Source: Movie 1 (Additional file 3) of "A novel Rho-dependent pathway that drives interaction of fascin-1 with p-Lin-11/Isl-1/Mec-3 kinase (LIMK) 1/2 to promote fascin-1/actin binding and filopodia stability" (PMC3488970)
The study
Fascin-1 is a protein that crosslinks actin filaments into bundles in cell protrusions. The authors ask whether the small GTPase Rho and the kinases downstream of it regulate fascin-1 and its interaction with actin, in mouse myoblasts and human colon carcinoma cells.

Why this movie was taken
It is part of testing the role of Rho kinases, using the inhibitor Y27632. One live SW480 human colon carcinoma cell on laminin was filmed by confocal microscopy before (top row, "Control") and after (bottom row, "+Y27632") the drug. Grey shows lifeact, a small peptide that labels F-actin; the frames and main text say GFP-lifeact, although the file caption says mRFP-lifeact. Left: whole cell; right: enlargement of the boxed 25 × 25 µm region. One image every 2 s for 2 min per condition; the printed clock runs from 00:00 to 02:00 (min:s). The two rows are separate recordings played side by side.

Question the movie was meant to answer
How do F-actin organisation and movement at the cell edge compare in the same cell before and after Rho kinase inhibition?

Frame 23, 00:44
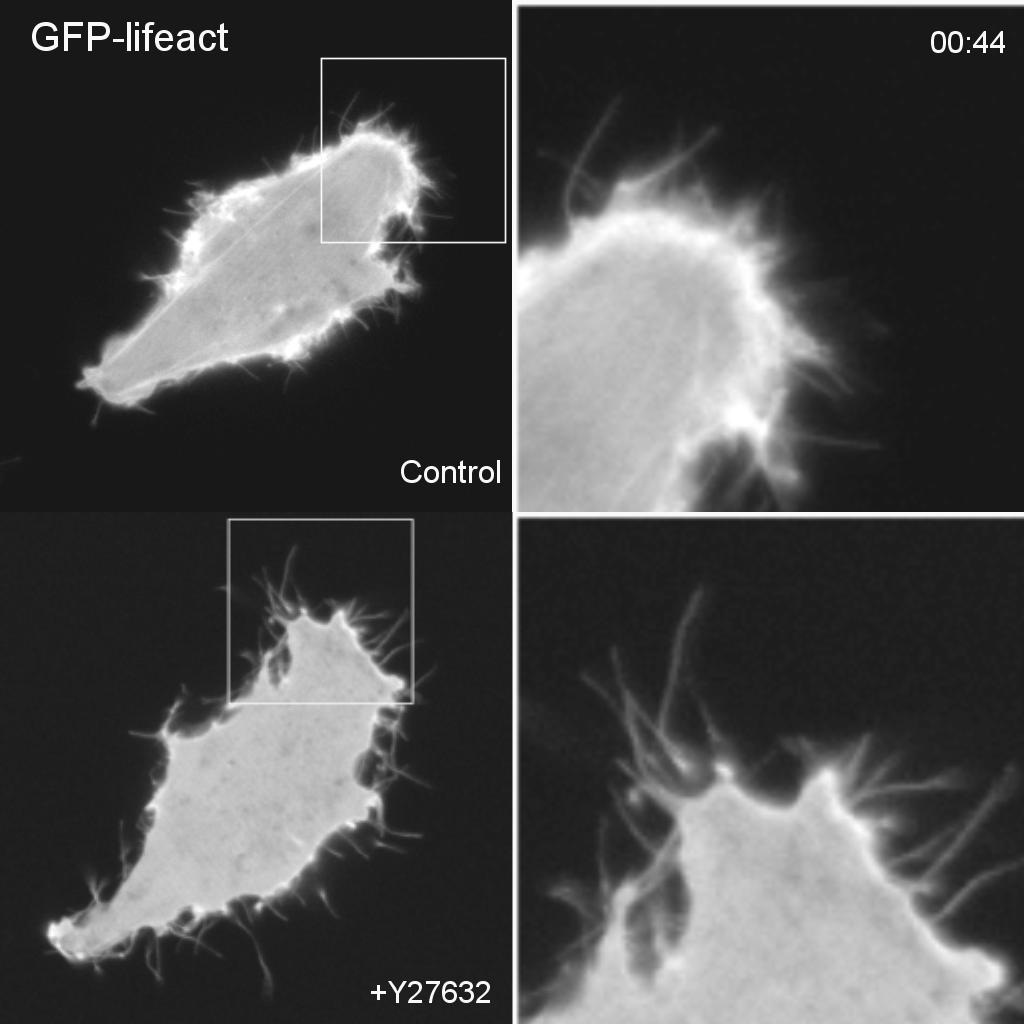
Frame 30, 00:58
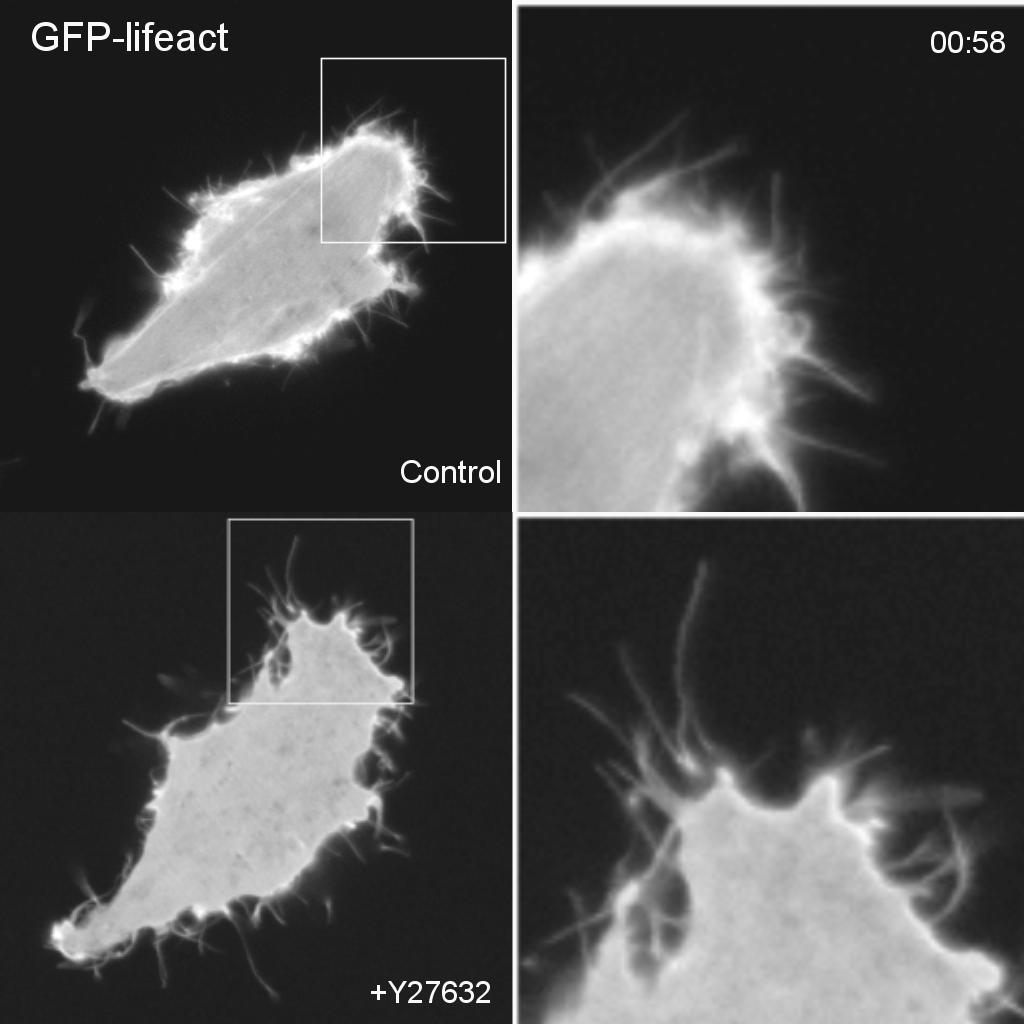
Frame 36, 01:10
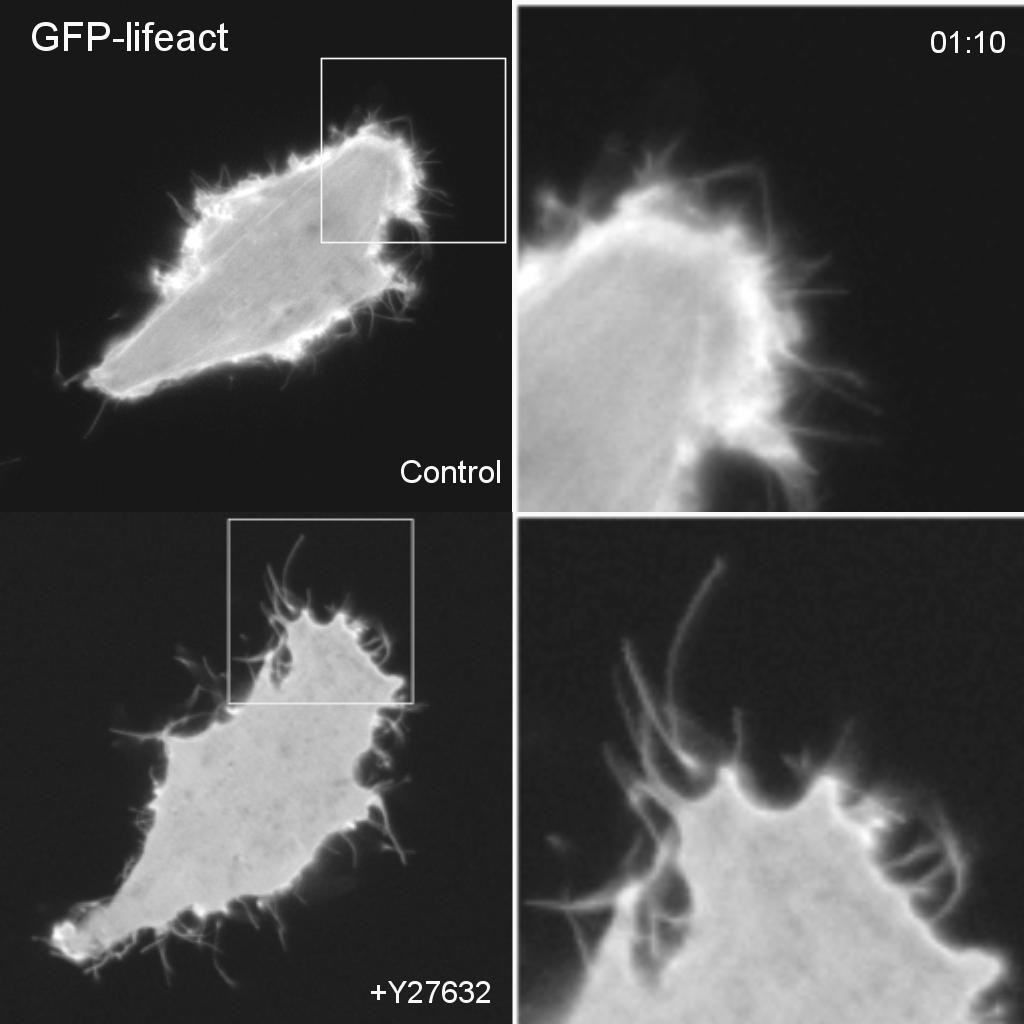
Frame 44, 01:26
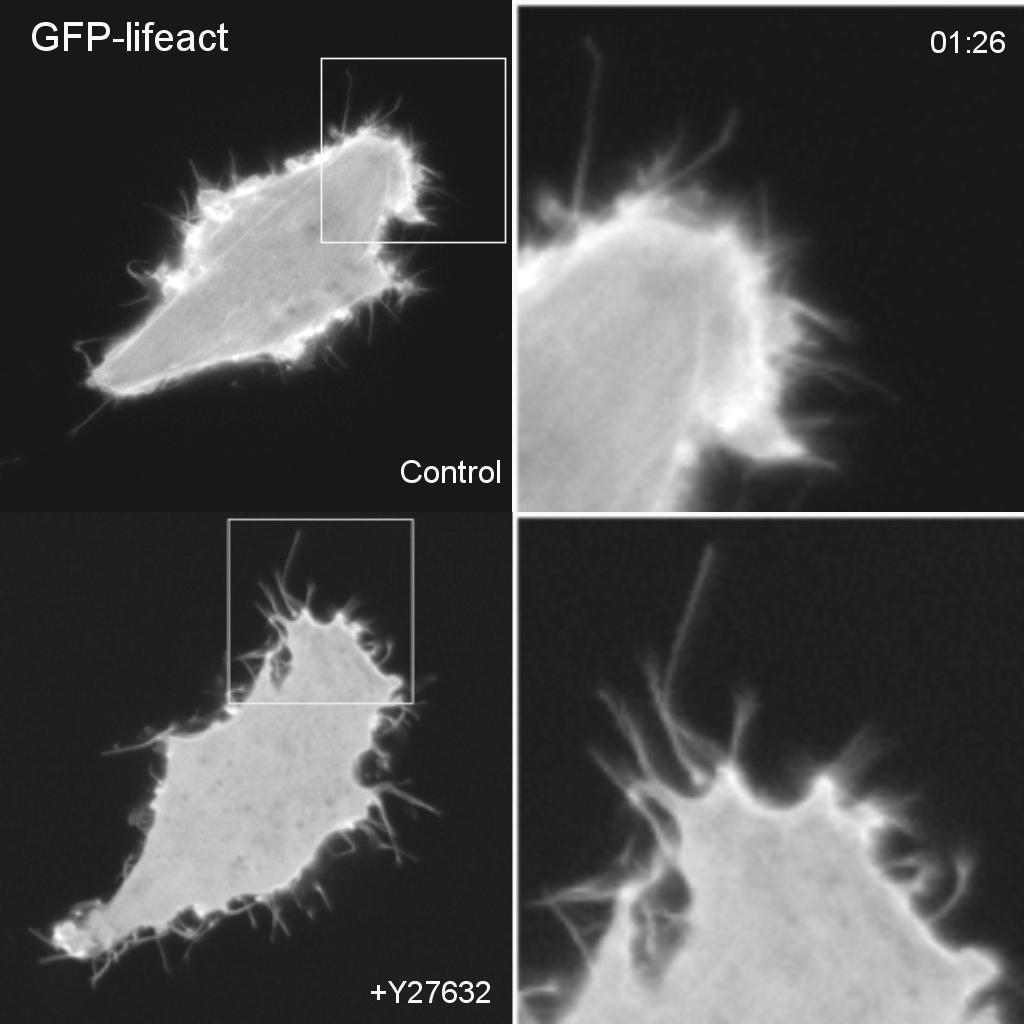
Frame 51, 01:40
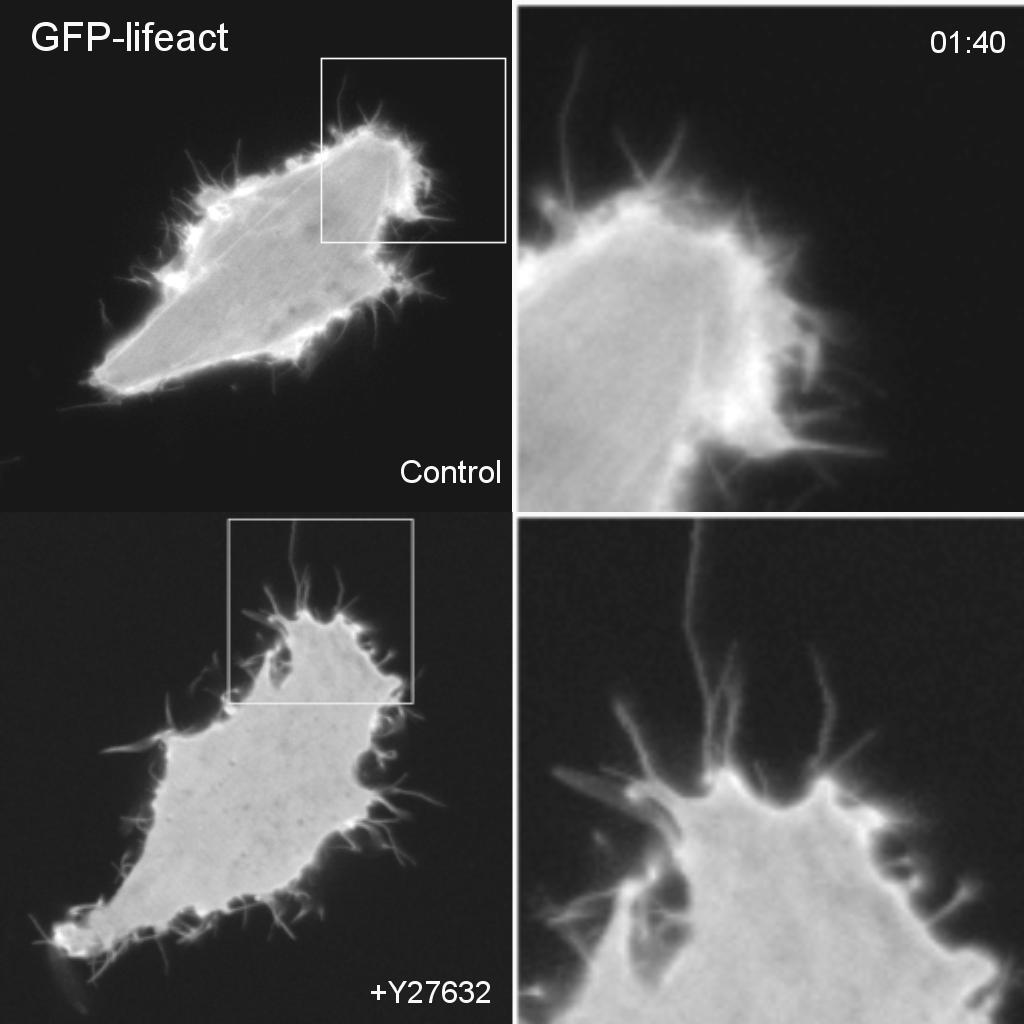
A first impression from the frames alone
Roots of separate filopodia appear to converge onto one apex. Seen: at 00:44 the long filopodium emerges near a bright root that is distinct from the adjacent corner, by roughly 1-2 µm. The two points draw closer by 01:26, lie side by side at 01:36-01:40, and by 01:54-02:00 several shafts radiate from one raised apex. This is slower than the swinging and suggests that the bases are not all fixed. Known: filopodial roots can drift laterally and merge in other cells. Inference: lateral drift, or zippering of roots by bundling proteins, continues under ROCK inhibition. Crossing projections could mimic a merger.

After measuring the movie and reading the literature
Filopodium foot shifts; apparent merger is likely crossing
In one drug-treated cancer cell, the bright foot of one filopodium shifts about one micrometre towards a cell corner and then stops beside it, and the later look of several filopodia sharing one apex is most likely shafts crossing in the image above feet that stay more than a micrometre apart.

What is missing comes first: the movie has one optical section and one actin label, so it cannot show whether filopodial feet meet at the same height. One cell and one event are described.

A bright foot of a filopodium does approach the tip corner of the Y27632-treated cell. It does not drift steadily from 00:44. Its distance to the corner stays near 1.7-2.2 µm until 01:16, then it moves 1.05 µm in 14 s, to 1.43 µm. The corner shifts by at most 3.4 pixels, so it did not carry the foot.

The final convergence onto one apex is not supported. Over the last 24 s the lowest measurable parts of the two legs stay 1.2-1.5 µm apart with almost no trend (rows 776-784, 11 to 13 of 13 frames). The apex is the node of an X above them. The node slides down, the shafts are separate again above it, and the shorter one goes from the right of the long one to its left. Crossing of flexible shafts in projection explains this best, as the reader allowed.

Some measurements go against that. The legs close at rows 768 and 772, by 1.0 and 0.6 µm per minute, as they would if leaning into a crossing but also if zippering from the node down. In a band average no separate left peak is found in frames 55-59, and the exchange of order passes through one unresolved frame. Brief contact is possible.

Identity is also unsure. The bright foot mostly carries a shorter filopodium, while the long one bends towards the corner. The foot appears between frames 20 and 21, well outside the nearby edge, so it may be a tilted shaft cutting the optical section. Its cause, including any membrane web, is untested.

Sideways motion near the edge is ordinary here. Moves of at least 1 µm in 28 s were found in the control rows (5/10 and 12/23 tracks at 0.8 µm) and less often in treated ones (6/16 and 2/14); the order holds at three distances. These tracks include shaft swing, and with one cell per movie and different labels no drug effect is claimed. Merge-like joins were 0 in the main movie, but that detector was not validated.

The passages and figures read in the source paper describe flexible filopodia and tip displacement, not root position. Drift and fusion of actin bundles, slower but persisting under myosin inhibition, are already published. What remains is one unexplained step in one cell.

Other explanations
(a) Zippering or merger of roots (about 12%). For: legs close at rows 768-772; shafts unresolved at row 700 in frame 55. Against: lowest legs stay 1.2-1.5 µm apart; shafts separate again above the node; order swaps.
(b) The 'root' is a tilting shaft cutting the optical section, so no root drift (about 35%; this concerns step 1 only and can be true together with the crossing). For: the spot appears between frames 20 and 21 and sits off the edge in haze. Against: it ends compact and on the corner flank.
(c) Rigid corner or stage motion (under 3%). Against: registration.
(d) A membrane veil pulls the foot in (about 10%). For: a faint web between shaft and corner at frames 36-47. Against: it may be out-of-focus shaft; no membrane marker.

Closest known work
PMC7296148 (opened by passages), the nearest: lateral drift, collision and zipper-like fusion of actin bundles in fibroblasts, lateral velocity 0.16 µm/s untreated and 0.12 with blebbistatin. Same: sideways motion persists when contractility is reduced. Differs: bundles in a lamellipodium, myosin II inhibition, fusion starting at tips; here one step of about 0.075 µm/s, no fusion shown. Left as new: one unexplained step in one ROCK-inhibited cell.
PMC2992051 (opened by passages): says filopodial fusion is predicted but 'not yet reported'; discusses lambda precursors.
PMC8960877 (opened by passages): filopodia rotate, buckle and explore 3D, which can produce projected crossings; no ROCK inhibitor in the passages read.
PMC5651867 (abstract only): myosin X clusters by lateral movement before filopodia form.

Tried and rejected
Overview registration returned zero, probably locked to the fixed box line; body-interior registration gave vertical-only shifts up to 4 px that the corner did not share; neither was used. The contour-apex tracker locked to the crop edge before frame 20 and counts the crossing as cell at the end. Blob tracking of the root stops at frame 46, so ridge detection was used afterwards; it also returns a spurious body-edge ridge near x=717. A claim that the legs stay about 1 µm apart at row 772 was dropped: that row closes, and only rows 776-784 are flat. The kymograph linker follows ridges, not proven roots, and mixes drift with shaft swing. Its merge detector has no verified positive case, so its zeros in the main movie are weak evidence.

